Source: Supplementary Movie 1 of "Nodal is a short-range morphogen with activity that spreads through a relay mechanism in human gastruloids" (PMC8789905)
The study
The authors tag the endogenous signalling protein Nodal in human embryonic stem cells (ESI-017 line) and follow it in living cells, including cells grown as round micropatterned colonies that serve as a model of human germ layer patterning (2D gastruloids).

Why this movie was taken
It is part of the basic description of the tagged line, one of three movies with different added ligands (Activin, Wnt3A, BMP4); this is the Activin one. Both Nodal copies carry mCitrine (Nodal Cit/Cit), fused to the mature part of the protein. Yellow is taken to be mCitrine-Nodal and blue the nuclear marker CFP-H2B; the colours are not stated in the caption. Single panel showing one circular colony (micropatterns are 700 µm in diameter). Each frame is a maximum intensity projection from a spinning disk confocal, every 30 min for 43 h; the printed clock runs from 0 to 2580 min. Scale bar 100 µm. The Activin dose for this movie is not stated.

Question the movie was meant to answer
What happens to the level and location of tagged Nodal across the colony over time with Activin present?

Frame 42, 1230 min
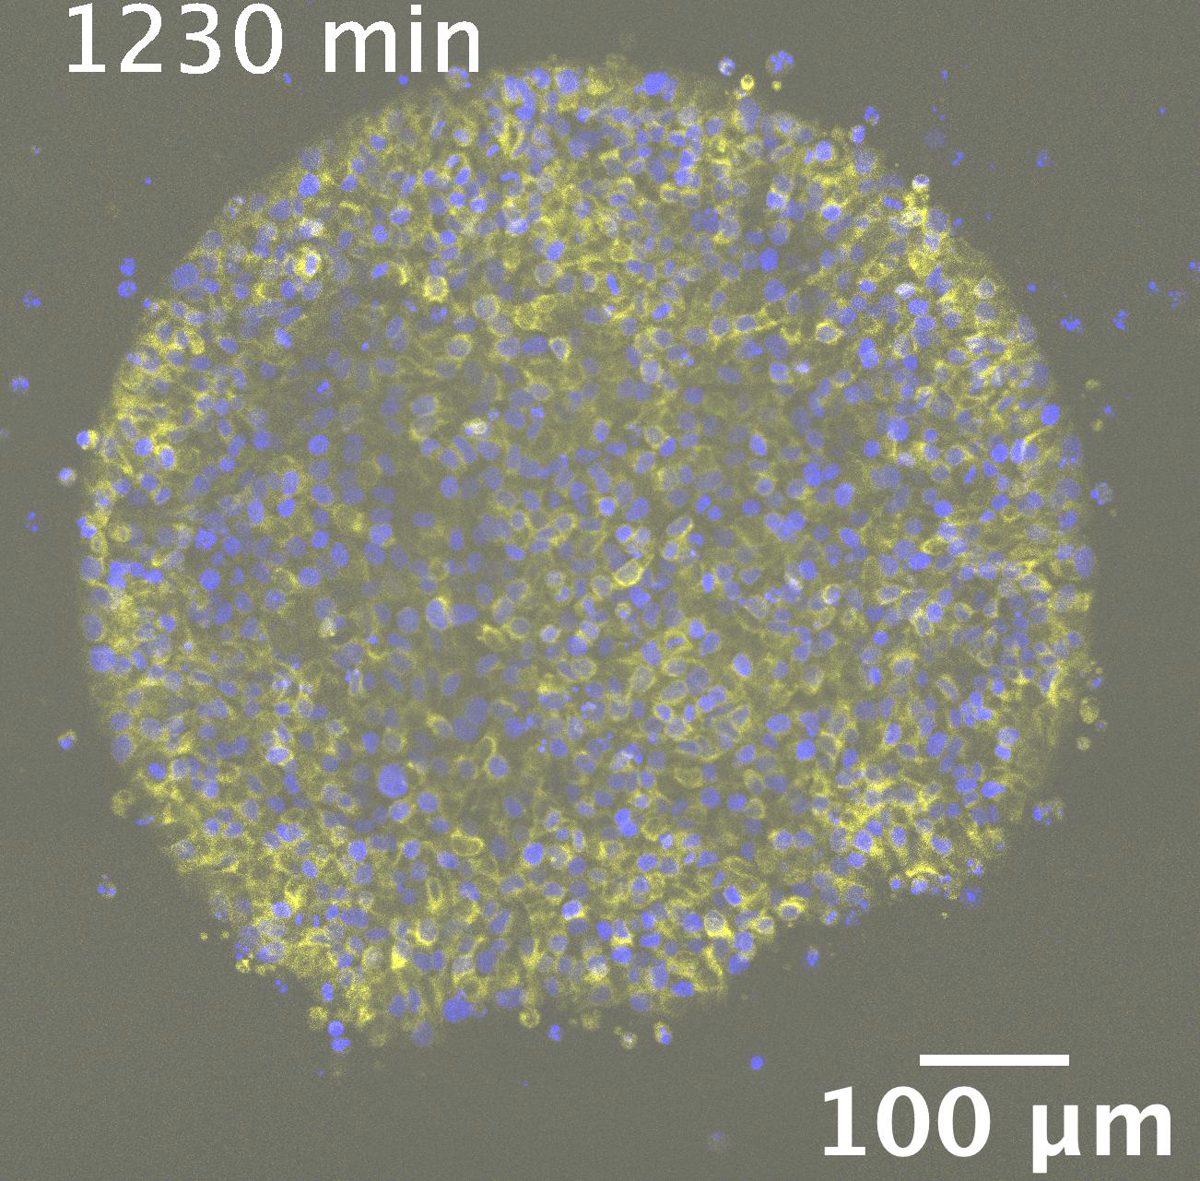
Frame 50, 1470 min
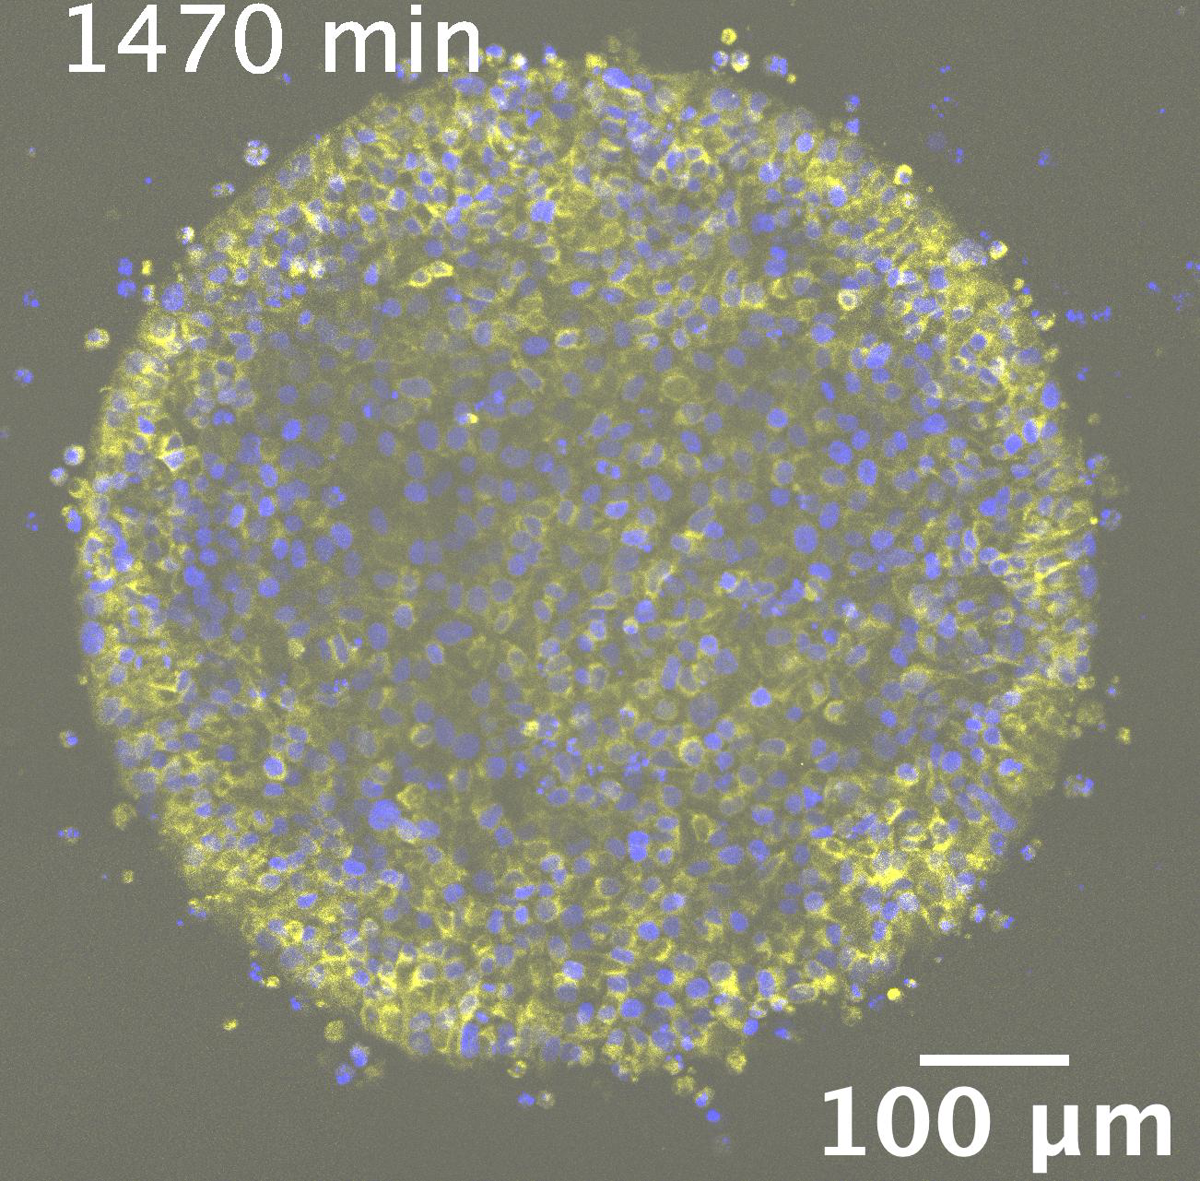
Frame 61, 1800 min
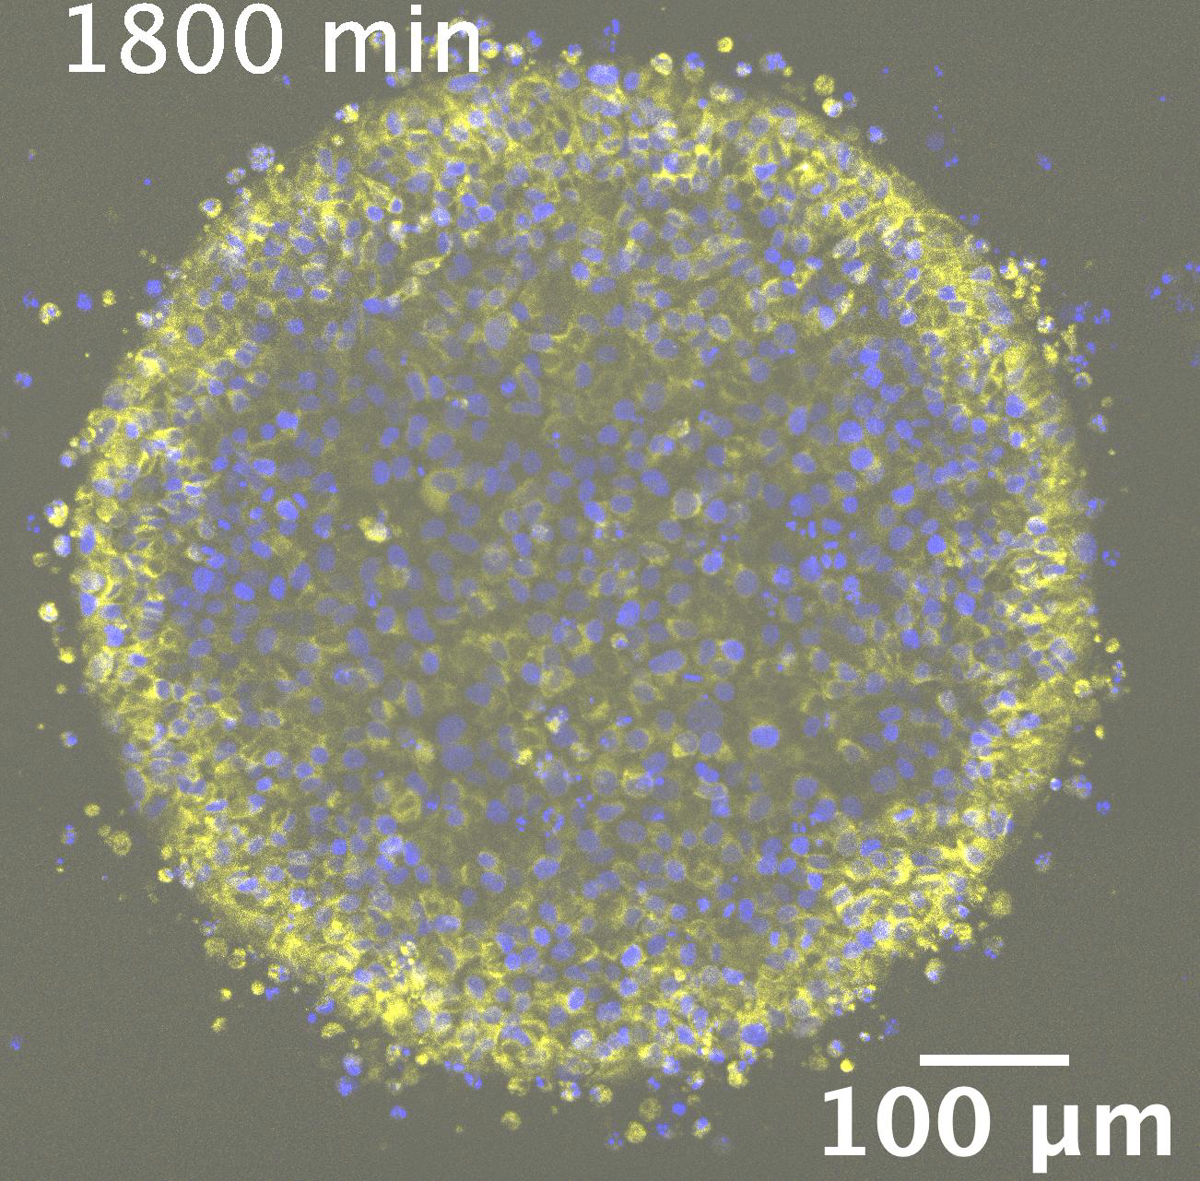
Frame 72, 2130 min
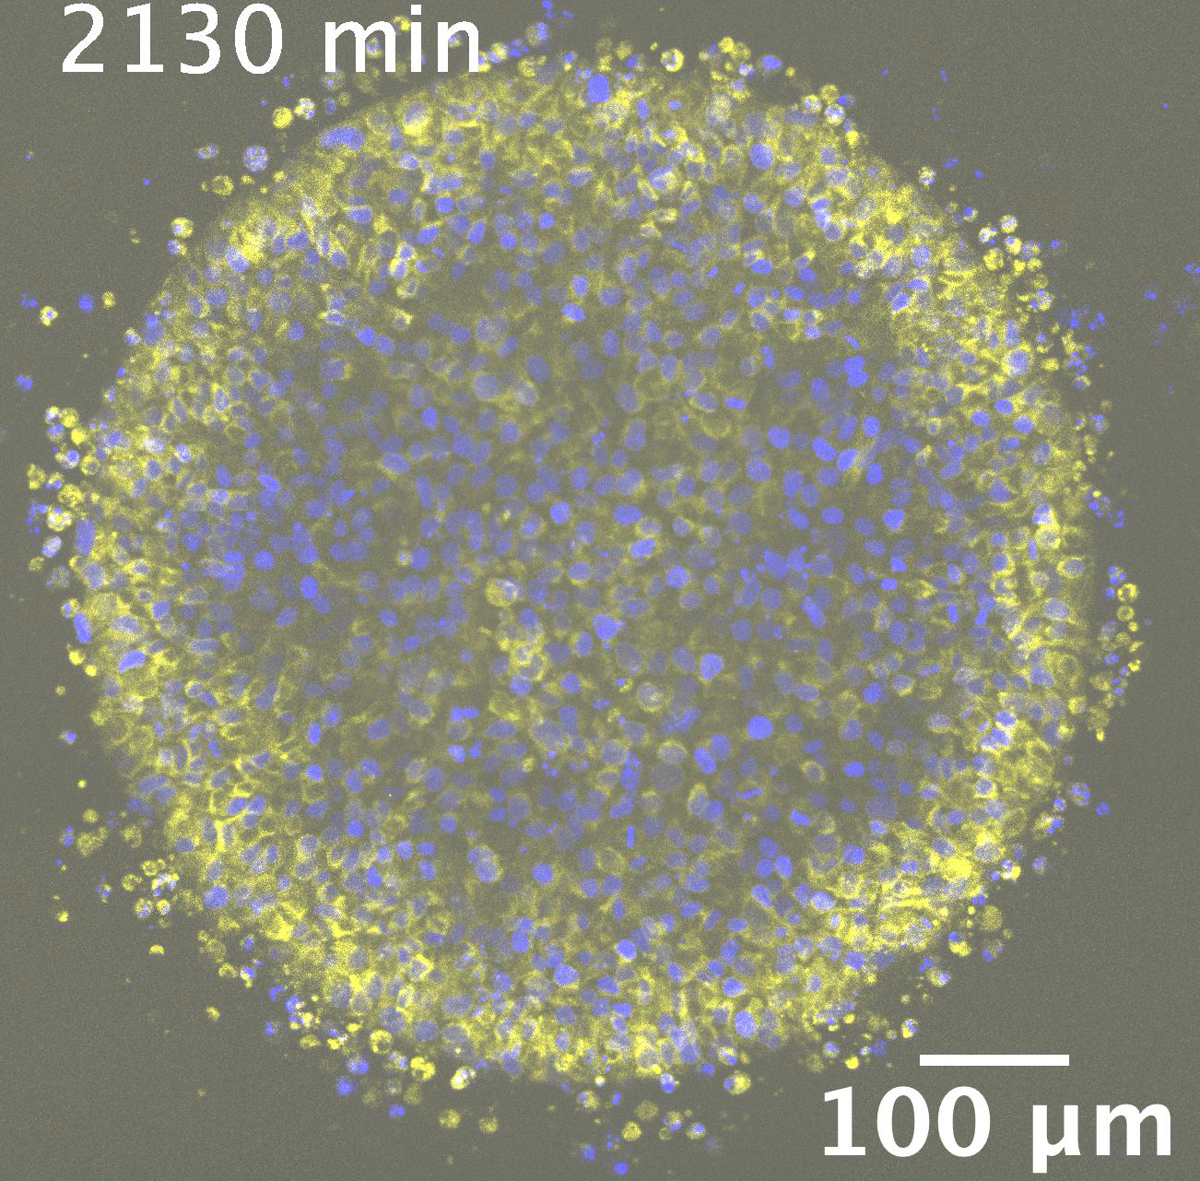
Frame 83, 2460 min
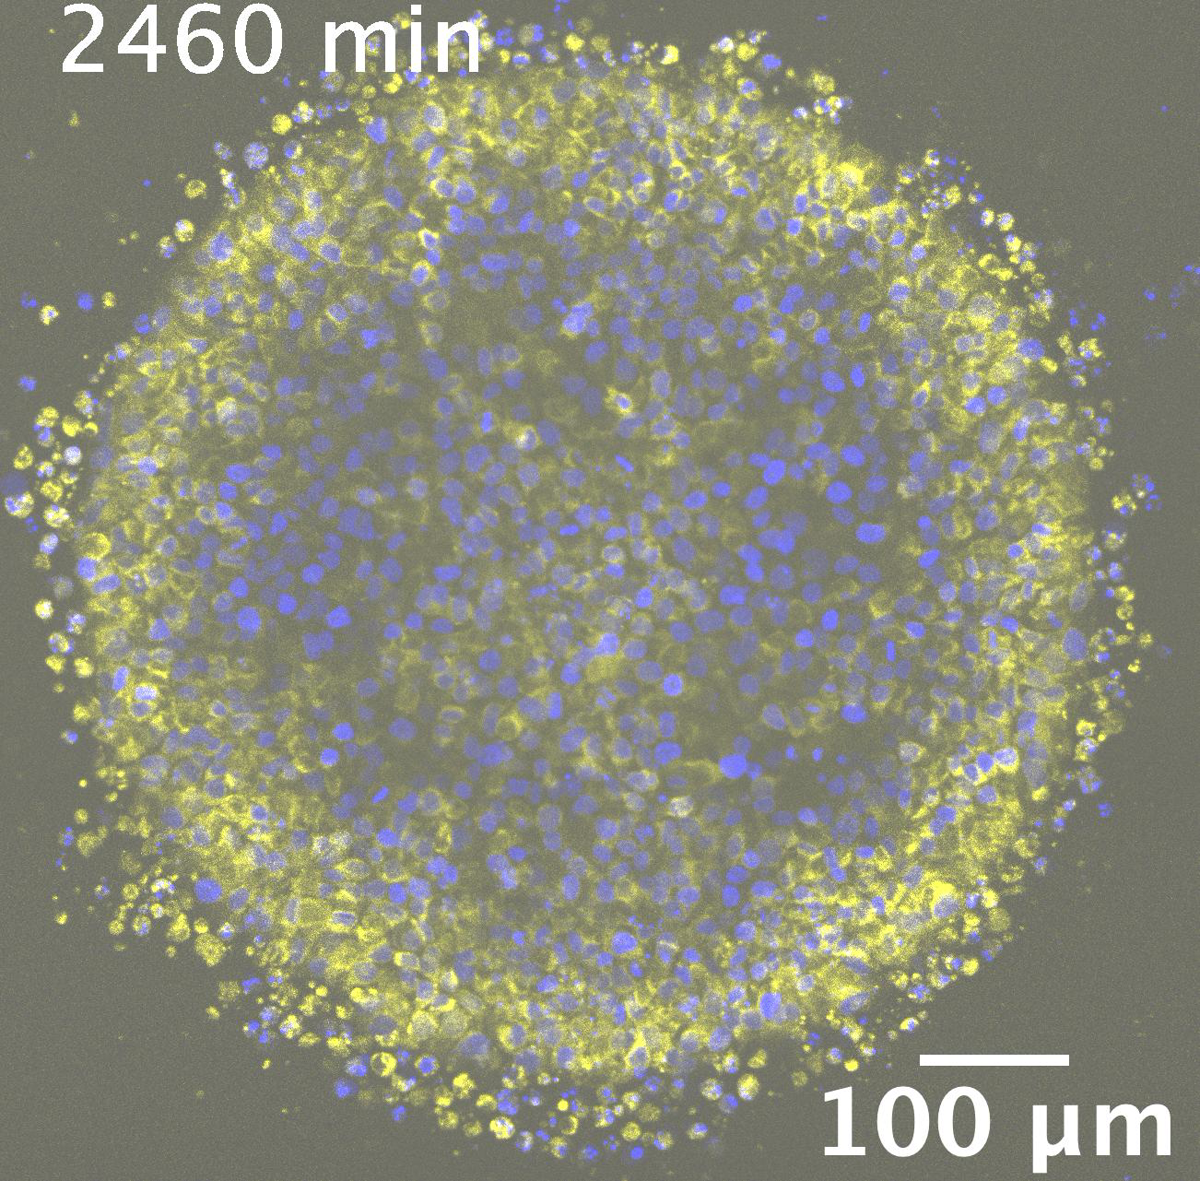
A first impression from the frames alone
A Nodal hot spot forms at the slowest-closing margin and persists for about 24 h. Seen: by 1170-1230 min an unusually bright mCitrine cluster sits behind the flattened margin. After the disc is complete around 1470 min it remains among the brightest parts of the rim to the end. Inference: prolonged free edge, tension, multilayering or piling up during delayed spreading may have locked in high Nodal, a memory of the retraction history. If edge exposure alone set the level, the patch should have equalised with the rest of the rim after closure.

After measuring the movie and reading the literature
Bright Nodal patch, retraction memory not shown
In one Activin-treated colony a lasting bright patch of the signalling protein Nodal forms on one side of a late-filling gap, but time spent retracted did not predict brightness in any of the three colonies filmed, so a memory of retraction is not shown.

The tests that would decide the cause could not be run: imposed gaps, replicate Activin colonies and depth. What follows is one Activin colony, compared with one Wnt3A and one BMP4 colony.

A stem cell colony given Activin pulls in part of its margin, refills its disc over about a day, and develops a Nodal-rich rim. The first reader saw a bright patch where the margin filled last and proposed that the rim remembers its retraction.

The patch is real in this colony. A small cluster behind the flattened lower-right edge becomes the brightest rim spot at frames 41-43 (1.72 times the rim median) and stays first or a near-equal second to frame 87, at about twice the median. It can be followed outward as the disc fills. It is not frozen at a set value: it brightens along with the rim.

Memory of retraction is not supported. The 50-100 degree stretch closes at much the same time, yet the patch sits at 40-50 degrees and 70-105 degrees ends at 0.94-0.97 of the rest of the rim. Along the moving edge, the 45-60 degree sector is dimmer than median until closure. Hours retracted do not significantly predict late brightness in any of 3 colonies, and pooled tests find no enrichment inside gaps or at flanks. In both other movies strong patches sit at margins that retracted little.

Some results lean the other way. Within the Activin colony the correlation is weakly positive (Pearson 0.20, p 0.10), three of its six late peaks lie within its main gaps, and the BMP4 colony has a patch beside its own gap. Three colonies cannot exclude a weak local effect, and the test had no positive control.

The images carry a caution. Noise maps show that each movie is a two-by-two mosaic, with differences of about 5, 9 and 20 per cent across the lower seam. The Activin and BMP4 patches share a tile. A weak shading fit leaves the Activin patch in place; the nuclear CFP check is too noisy to settle it. Nuclear density is near median, but overlapping nuclei cannot be counted in a projection.

The simplest account, inferred, is ordinary patchiness, perhaps sustained by Nodal's self-induction. The source averages over angle and, in the parts read, does not discuss patches, though Fig. 1c and Supplementary Fig. 4 show uneven rings. The nearest other paper opened, PMC4585749, shows edge-first differentiation with stronger traction; only the description of this single patch is left as new.

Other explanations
1. RETRACTION MEMORY (tension, free edge or delay), about 10%, cause untested. For: place and time coincide on one flank; another bright spot near the other flank (113-123 deg); the non-significant positive lean in this colony. Against: 70-105 deg, as late to close, is 0.94-0.97; the 45-60 deg sector is below median until closure; 0 of 3 colonies significant, and Wnt3A is negative early (rho -0.52, p 0.01, frames 28-32).
2. TILE SHADING / STITCHING as main cause, about 13%. For: noise maps show all 3 movies are 2x2 mosaics (overlap about 370-830 px); fourfold diagonal component 0.08, 0.04, 0.23; at the lower seam the overlap is 0.95, 0.91, 0.80 of the single-tile side; Activin and BMP4 patches lie in the same tile. Against: fitted correction leaves the sector at 1.23-1.27 (raw 1.21), although the model is weak (variance 0.116 to 0.111); Wnt3A does not peak there, though its sector is 1.06-1.23; no step at the seam. Nuclear CFP in the sector is 1.16 (frames 61-87) and 1.06 (frames 1-8), within a wide spread of 0.75-1.28, so this check is insensitive.
3. MULTILAYERING, about 12%. Nuclear density 0.97-1.10 of median in projection, but overlapping nuclei are undercounted and z is not available.
4. Shed or dead bright cells: outside the edge, whereas the patch is about 45-106 um inside it.

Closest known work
PMC8789905 (source, opened): edge-high Nodal in Activin colonies, angle-averaged; uneven rings visible, not discussed.
PMC4585749 (nearest other paper, opened, passages): hESC colonies differentiate first at the edge with BMP4 or Activin; more actomyosin and traction there. Same: edge position and mechanics. Differs: no Nodal reporter or retraction history. Left as new: only the description of one lasting angular patch beside a refilled gap in one colony; no mechanism.
PMC9867713 (opened, passages): local epithelial disruption lets hiPSCs sense BMP4/Activin. Differs: GPC4 knockdown, NODAL expression unchanged, no refill.
PMC11178500 (opened, passages): crowding pre-patterns fate through ETV4. Differs: no Nodal patch in the passages read.
PMC10064534 (search hit only, not opened): detachable ring around hiPSC colonies, close to the proposed barrier test.

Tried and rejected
A fixed rim ring is empty over the gap before closure, so a margin-following band was added. Vignetting alone: the fitted tile model did not flatten the patch, but the fit is weak. Flank enrichment in two colonies: not significant pooled. Some late-closing values in the other movies (near the clock text or the dim BMP4 edge) are segmentation failures; they also add noise to the retraction-hours correlations. BMP4 normalised values before about frame 45 are background noise and were not used. A first peak search ran out of memory and was redone.

